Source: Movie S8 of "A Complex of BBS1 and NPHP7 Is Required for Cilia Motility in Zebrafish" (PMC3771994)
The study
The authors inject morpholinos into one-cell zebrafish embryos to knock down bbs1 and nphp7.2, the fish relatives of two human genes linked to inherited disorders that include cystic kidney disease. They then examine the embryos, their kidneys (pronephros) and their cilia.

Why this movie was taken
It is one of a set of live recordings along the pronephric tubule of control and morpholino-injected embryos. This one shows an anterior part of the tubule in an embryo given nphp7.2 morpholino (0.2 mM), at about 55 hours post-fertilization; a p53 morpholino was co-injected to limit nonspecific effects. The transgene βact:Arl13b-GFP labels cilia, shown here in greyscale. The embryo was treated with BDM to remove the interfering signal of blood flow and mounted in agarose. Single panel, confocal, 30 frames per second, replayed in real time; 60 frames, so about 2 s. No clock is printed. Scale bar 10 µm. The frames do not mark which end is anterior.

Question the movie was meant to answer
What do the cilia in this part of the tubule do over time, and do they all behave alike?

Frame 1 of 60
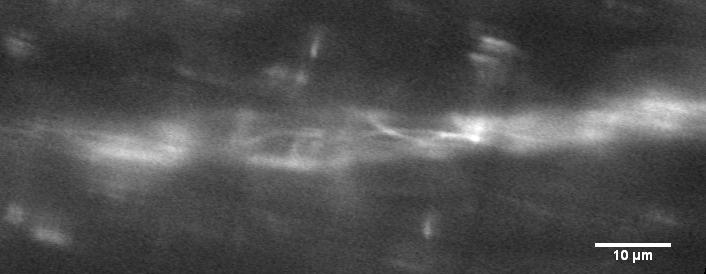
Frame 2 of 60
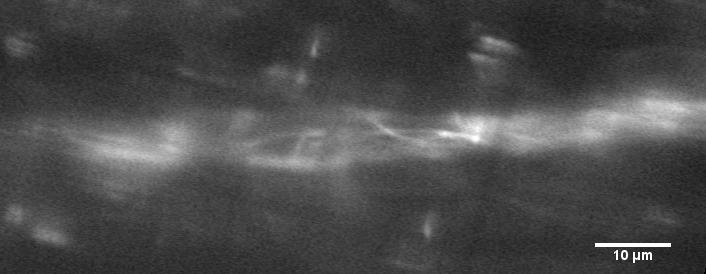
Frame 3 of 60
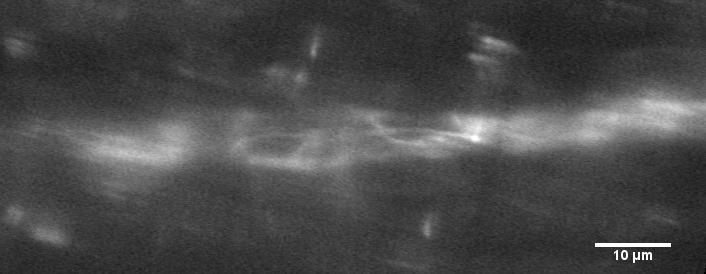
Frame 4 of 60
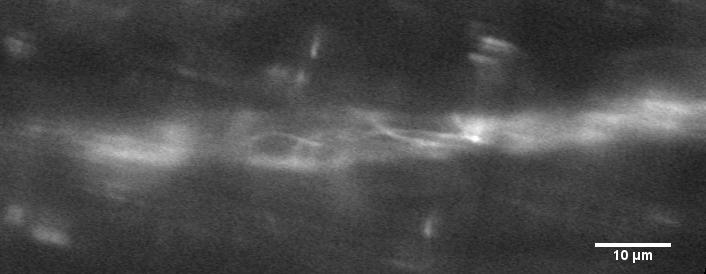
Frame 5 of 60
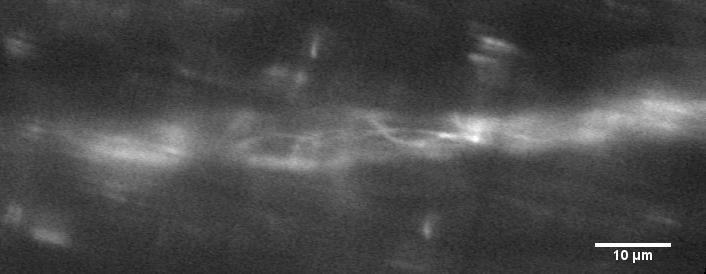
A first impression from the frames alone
One group of cilia cycles through the whole movie while most of the nphp7.2-knockdown lumen barely changes. Seen: the mid-tubule shaft and the bright patch beside the spot change position through all 60 frames. The dense bundles keep their envelopes, and a sharp streak a few micrometres beyond the spot keeps its place. Extratubular rods hold still, so tissue drift is excluded. Known: wild-type pronephric cilia normally beat along the tubule. Inference: motility is lost or reduced cilium by cilium or cell by cell, not uniformly dimmed. Unequal morpholino dose, or different sensitivity of single-ciliated and multiciliated cells, could produce this mosaic. Haze may hide small strokes.

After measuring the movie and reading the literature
Beating cilia survive in islands between still bundles
In one fish embryo given an nphp7.2-blocking reagent, a stretch of kidney tubule keeps a few short islands of fast-moving cilia between long bundles with almost no measurable motion, whereas in two control tubules cilia move everywhere.

First, what cannot be tested. These recordings carry no cell borders, cell-type marker, dose label or depth series, and 30 frames per second cannot give true beat rates. The cause is untested, and the pattern is counted in one movie of one embryo.

The kidney tubule of a young zebrafish normally has moving cilia all along it. With nphp7.2 knocked down, the reader saw one group moving while the rest barely changed. The patchiness is real: of nine 10-um windows, five are quiet and three clearly move; of 20 control windows, none is quiet. The shafts beside the bright spot fluctuate 9 to 12 times above noise, the right bundle sits at noise (0.86) and the left barely above it (1.22). The map is stable between movie halves, correlation 0.86. Drift is at most 0.05 pixel.

Two details need correcting. There are several islands, four or five depending on threshold, including a slow one at the left edge; a weaker patch lies in the far-right region called unchanging. And the rods outside the tubule tremble faintly, about 0.05 um, far too little to explain a 1.45 um hop.

Some measurements cut the other way. Ridge tracking gave about 1.2 um at two columns in the still bundles, where the ridge is too broad to trust. Both bundles keep a small residual motion after heavy smoothing. In the blur test all 20 control windows, softened to match the bundles, still move more than the bundles; but the lowest 5% of pixels in one blurred control overlap them. Haze is unlikely to be the whole story, yet a flat blur is a rough stand-in for defocus.

The pattern does not clearly repeat. S7, at the same dose, is nearly still; its dense tuft is quiet in 2 of 7 windows, and its dim shafts may move weakly. S18 (0 of 7 windows quiet) and S4 (0 of 12) move throughout.

The interpretation is partly supported. Loss is uneven along this tubule, but the islands also look weaker than controls, so 'patchy' and 'dimmed' both apply. Incomplete knockdown is plausible: a faint normal-size transcript band remains in Figure S4C, though that gel pools embryos. Cell type remains an untested alternative.

The paper already says most cilia in this movie are reduced or abnormal, and that the nasal pit keeps motility 'only in focal areas'. Patchy beating is also known in RPGR-deficient airway cells, and mixed motile and immotile cilia in normal zebrafish organs. What is left is a measured map of islands in one tubule: genuine but modest.

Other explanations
1. Optics (defocus, overlap). FOR: bundles hazy, liveliest shafts sharp; pixel overlap in the blur test. AGAINST: 20 of 20 blurred control windows exceed the bundles; hazy patch g1 still moves (var/noise 5.9). About 0.2.
2. Cell type: dense multiciliated tufts stop, single shafts continue. FOR: both large still regions here are dense, and the quietest 2 of 7 S7 windows are its dense tuft. AGAINST: S7's single shafts are also nearly still; no marker. About 0.2, untested.
3. Crowding, or flow altered by cysts. Untested. About 0.1.
4. Passive pushing by neighbours or fluid. Plausible for the slow left-edge island (<2 Hz); less so for the sharp 11.4 Hz patch. About 0.05 as the main cause.
5. Aliasing: bundles beating at a multiple of 30 Hz look frozen. Would need many cilia at that exact rate. About 0.03; needs faster imaging.
6. Drift or vibration: rejected as cause of the islands (field <=0.05 px; rods about 0.05 um), though it may explain the bundles' small residual.
7. BDM or mounting: used for the Arl13b-GFP tubule imaging in general; controls move in 20 of 20 windows.

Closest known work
Nearest: PMC3771994 (source, opened): reports reduced motility of most tubule cilia, and focal preservation in the nasal pit with the same morpholino. Left as new: only the measured map of islands and quiet bundles in one tubule movie.
PMC13178666 (opened at passages): RPGR-deficient human airway cells differ among cells of one patient and within knockout cultures, from static to beating; knockout pools were mixed. Same kind of patchiness; different gene, organ, species.
PMC8393663 (opened at passages): wild-type zebrafish have a central immotile patch in the nasal pit and about 20% immotile cilia in the left-right organizer. Normal patchiness, other organs.
PMC3641089 (opened at passages): dyx1c1 morphants with kidney cysts, short pronephric cilia and lost dynein arms; passages seen describe fixed tissue.
PMC5608511 (abstract opening only): motile/immotile ratio set by Notch in the left-right organizer.
PMC10582032 (opened): no match for the motility terms.

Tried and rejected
Drift or vibration as cause; bleaching and noise; haze as sole cause (unlikely, not excluded; pixel-level overlap in S13); true beat frequency (aliasing); ridge tracking in broad bundles (1.18-1.20 um at x=160 and 550, judged noise); clear repeat in S7 (not found); a fixed island count (depends on threshold). My earlier statement that saturation is mostly the scale bar is now checked. First script failed on an array-shape error.

